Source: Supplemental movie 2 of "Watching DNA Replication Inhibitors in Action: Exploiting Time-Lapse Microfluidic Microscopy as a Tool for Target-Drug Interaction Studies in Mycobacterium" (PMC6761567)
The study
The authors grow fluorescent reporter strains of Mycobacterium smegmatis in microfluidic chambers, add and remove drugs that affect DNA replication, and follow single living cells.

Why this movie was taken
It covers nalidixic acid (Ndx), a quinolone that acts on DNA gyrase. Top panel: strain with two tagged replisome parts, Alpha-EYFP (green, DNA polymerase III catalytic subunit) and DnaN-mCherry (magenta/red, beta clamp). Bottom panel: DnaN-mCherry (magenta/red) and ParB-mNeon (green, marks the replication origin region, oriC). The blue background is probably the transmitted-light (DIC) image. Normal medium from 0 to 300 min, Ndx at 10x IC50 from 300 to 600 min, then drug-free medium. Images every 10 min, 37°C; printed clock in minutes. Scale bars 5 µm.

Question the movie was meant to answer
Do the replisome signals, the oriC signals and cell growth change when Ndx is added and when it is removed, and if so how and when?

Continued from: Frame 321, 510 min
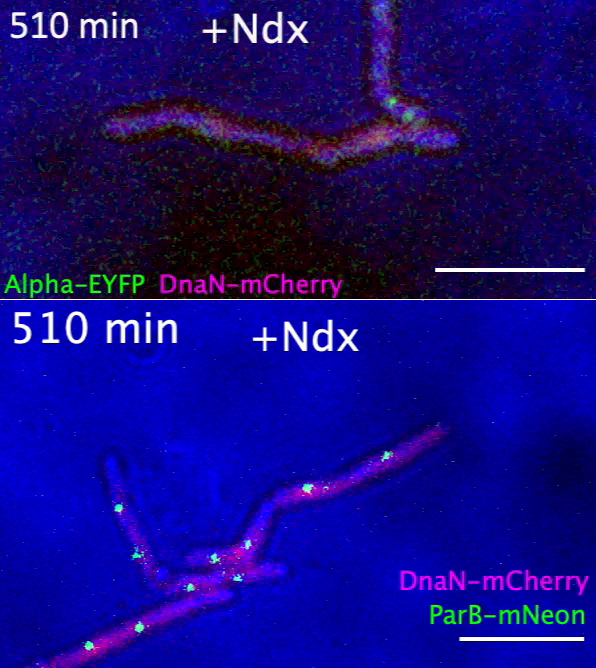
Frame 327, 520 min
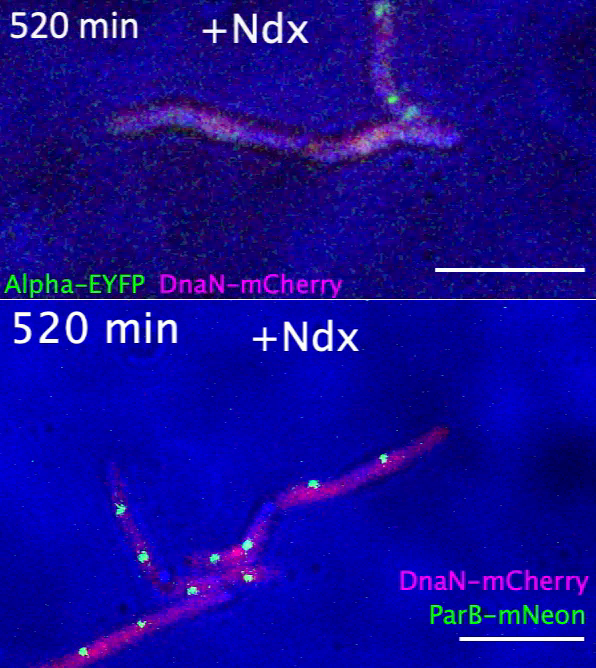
Nalidixic acid still holds replication and elongation down, with 80 min of scheduled exposure left. The same ten ParB foci persist without visible duplication, and the faint speck past the long arm's bend is gone, so it was not a new origin. Origin spacing changes in both directions: the outer pair in the upper daughter closes from about 3.4 to 3.0 µm, while the lower daughter's pair widens from 1.9 to 2.3 µm. Without replisome foci, this again fits local nucleoid movement, although the two signals sit slightly offset and part of the shift may be registration.

In the Alpha/DnaN cell, the patch between bend and contact rises modestly, from about 1.3 to 1.5 times the other arm, and overlaps Alpha while transmitted light also rises, so it is not a contrast effect. Clamps and polymerase retained on stalled DNA could explain it, but so could both proteins collecting in a compacted nucleoid. It remains broad, and the changed outline indicates a focus shift, so reassembly is not established. The sister's Alpha spot nearest its bend sharpens, again without matching DnaN. Neither strain's visible tips advance.

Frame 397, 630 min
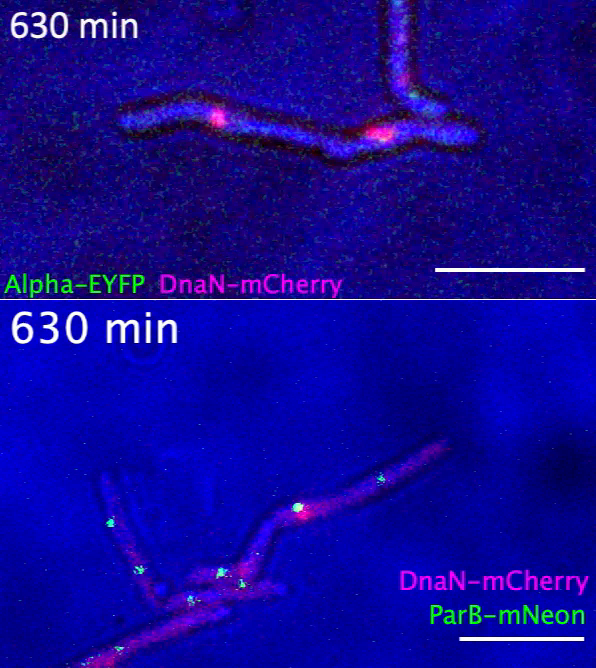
Replisomes begin to reload within about 20 min of the nalidixic acid label disappearing at 600 min. DnaN is still dispersed at 610 min, but at 620 min the Alpha/DnaN cell has two strong, elongated DnaN foci, which by 630 min are compact and about 5.5 µm apart. A similar cell outline at 550 min showed no such foci, so focus change alone cannot explain them. They form within the two weak enrichments that lasted through the drug, near the positions of the replisomes lost at its start. That favours reassembly on the same chromosome regions, perhaps at stalled forks. Alpha at both sites is no stronger than it was under drug, so active synthesis is not yet shown.

In the upper DnaN/ParB cell, clamps also gather at 620 min, beside the origin just past the bend, which favours new initiation at oriC or restart nearby, and the neighbour gains a focus. Other origins, including both in the short arm, have no distinct DnaN focus, so recovery is staggered. As gyrase is freed, forks can probably move again, perhaps after DNA repair. No origin has visibly duplicated; one near the crossing fades, probably out of focus. Elongation has not visibly resumed.

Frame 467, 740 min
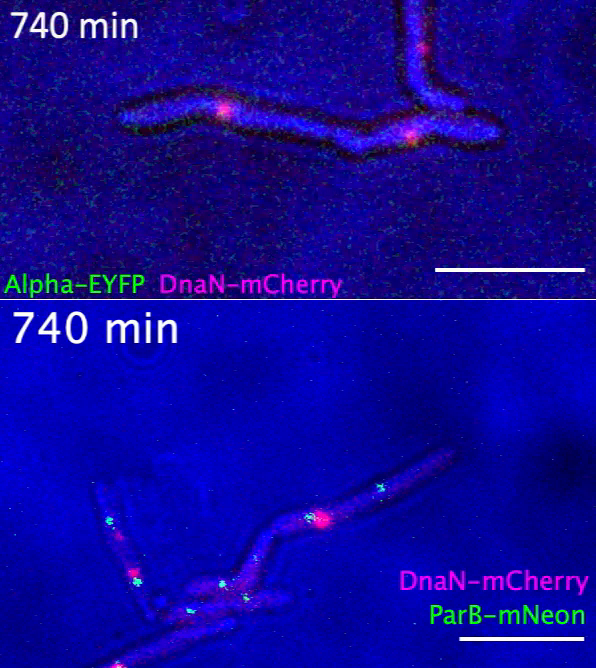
Both strains rebuild replisomes one site at a time, while growth lags behind. In the Alpha/DnaN cell, Alpha clearly overlaps both DnaN foci by 650 min, from 640 min at one of them, so polymerase has joined the clamps, which makes resumed synthesis likely. The foci separate from about 5.5 to 6.3 µm and remain at 740 min. The sister gains a DnaN focus by 700 min, away from its older Alpha spots. Those spots fade by about 720 min, so they were not waiting replisomes.

In the upper DnaN/ParB cell, the replisome past the bend persists just beside its origin. A second focus in the inner arm is clear by 660 min and fades by 720-740 min, perhaps a restarted fork finishing a partly copied chromosome, or one collapsing. DnaN gathers near both short-arm origins at 730-740 min. No origin clearly duplicates.

The Alpha/DnaN cell hardly lengthens before 660 min, then gains about 0.7 µm by 740 min, roughly 0.5 µm per hour and well below the drug-free 2.4 µm per hour of one daughter, perhaps because DNA repair is still restraining elongation. A step in its outline at the bend sharpens, a possible new division site.

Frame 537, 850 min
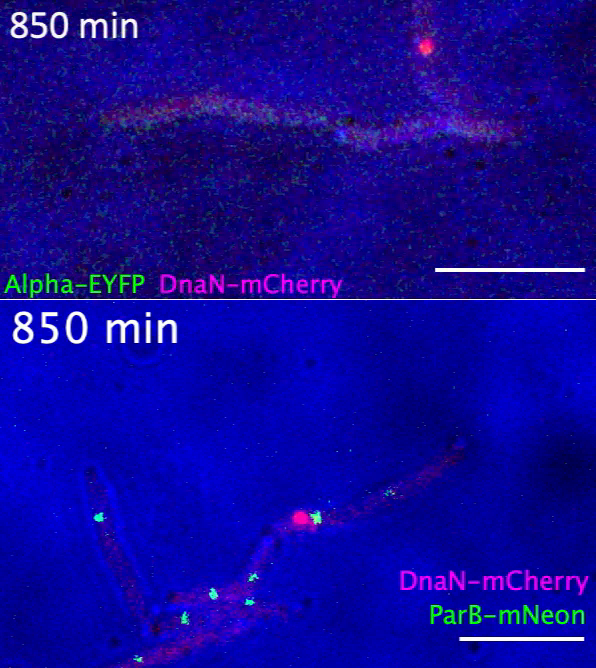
Recovery now splits: some replisomes come off while one stays at the same origin. In the Alpha/DnaN cell, one focus is lost by 770 min and the other by 780 min, each with overlapping Alpha just before, while the sister keeps a strong DnaN focus. Loss after about 150 min is slightly later than this cell's drug-free round of 130-140 min, which fits slowed termination, although collapse is possible.

In the short-arm cell, two DnaN foci sit between the origins and disperse by 810 min, without visible origin duplication. A lifetime of only 70-80 min favours restarted forks finishing part-copied DNA over the new initiation their position at 740 min suggested. This arm also separates from its partner at the bend by about 780 min, keeping two origins.

The upper cell's replisome has persisted about 230 min, twice a drug-free round, and its origin now lies on its outer side without a clear duplicate. Clamps may be stalled or engaged in repair there.

Elongation is recovering: the Alpha/DnaN pair gains about 1.1 µm between 740 and 830 min, somewhat faster than before, and its outline becomes clearly offset at the bend, probably daughters separating.

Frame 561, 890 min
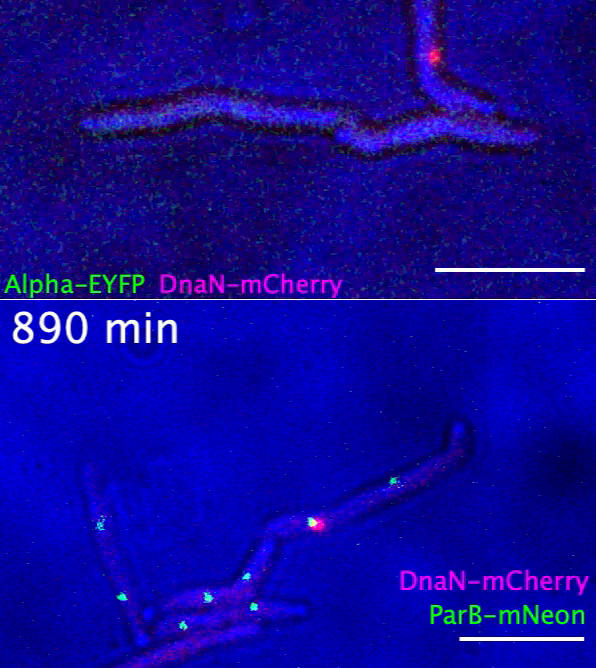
Elongation recovers ahead of any new round of replication. In the Alpha/DnaN strain, both outer poles of the bent pair move away from the bend and add about 0.7 µm between 870 and 890 min, roughly 2 µm per hour. This continues a gradual speeding up rather than a sudden switch, and it approaches the 2.4 µm per hour of a drug-free daughter, although two cells now contribute to it. The pair still has no DnaN foci, so no new round has visibly begun some 110 min after the last replisome came off. The sister's DnaN focus persists.

In the upper DnaN/ParB cell, the long-lived clamp focus moves about 0.6 µm outward and passes its origin again, then looks smaller by 890 min. This argues against a fixed position beside the origin, but not against stalling, since ParB remains unsplit after about 270 min. The outline steps at this cell's bend by 880-890 min, so it may also be dividing, with the clamp focus in the outer part. The second short-arm ParB focus returns to view, rather than duplicating. The upper cell's tip gains perhaps 0.3 µm and hooks as it grows.

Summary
*M. smegmatis* elongates at its poles while replisomes copy the chromosome and sister origins move apart. Before drug, DnaN clamps gathered beside both visible origins at 60-70 min, ParB foci split by 80 min, and clamps dispersed by 180 min, suggesting a round of roughly 100-110 min; the Alpha/DnaN cell took 130-140 min (100 to 230-240 min). Related DnaN-reporter work gives 130 min (PMC6056748). Both filaments lengthened and divided at their bends before drug.

Under nalidixic acid, DnaN foci dispersed by 310-320 min, including some only 30-70 min old, probably because trapped gyrase and unrelieved supercoils stalled forks. ParB stayed on the origins, but none visibly duplicated. Elongation continued for about 30 min, then nearly stopped.

After the label disappeared at 600 min, DnaN was still dispersed at 610 min but formed foci at 620 min, in the places where weak DnaN and Alpha enrichment had lasted through the drug. Alpha was clear at both Alpha/DnaN foci by 650 min. Those foci were lost at 770-780 min, while one in the DnaN/ParB strain lasted to 890 min. Growth restarted after about 660 min and sped up steadily. No origin clearly duplicated after washout.

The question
The movie answers it partly. Replisome foci clearly change: present at 300 min, gone by 320 min, absent as foci through 610 min, and back at 620 min. The older ParB-strain foci were due to end about then, so the young foci carry the case for a drug effect. In the companion novobiocin movie, foci persist well over 100 min in drug, so this fast loss is not shared by every gyrase inhibitor and points to trapped gyrase, though doses may not be equivalent. Origin signals persist, but duplication and outward segregation stop. Elongation of an Alpha/DnaN daughter falls from about 2.4 to 0.15 µm per hour, then climbs for the pair that follows from about 0.5 µm per hour (660-740 min) to about 2 µm per hour (870-890 min). Replication recovery is incomplete: Alpha is dim and no new origin splitting appears by 890 min. With a few cells and no untreated control past 300 min, timing cannot be generalised.

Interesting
1. One clamp focus in the upper DnaN/ParB cell lasts about 270 min after washout while its origin stays unsplit (620-890 min). It could mark a stalled fork or repair. I am confident it persists, unsure why. Imaging DnaN with RecA or single-strand-binding protein, plus nucleotide-analogue labelling, would separate repair from synthesis.

2. Cells appear to divide during recovery without new origin duplication: the short arm separates by about 780 min, keeping two origins, and the Alpha/DnaN pair is clearly offset by 830 min. Division may be using chromosomes copied before the drug. Confidence is moderate; membrane and septum markers with DNA staining would test it.

3. Under drug, weak bands of DnaN and Alpha stay in place until replisomes reform there (340-620 min), and origins shift reversibly, one pair from about 2 to 1.3 µm and back (480-510 min). In the companion HupB movie the same drug condenses nucleoids within about 20 min, so the bands may be protein in compacted nucleoids rather than clamps on stalled forks. Confidence is moderate for the bands and low for their cause. HupB, DnaN and ParB imaged in one strain, or photobleaching recovery of DnaN, would decide.

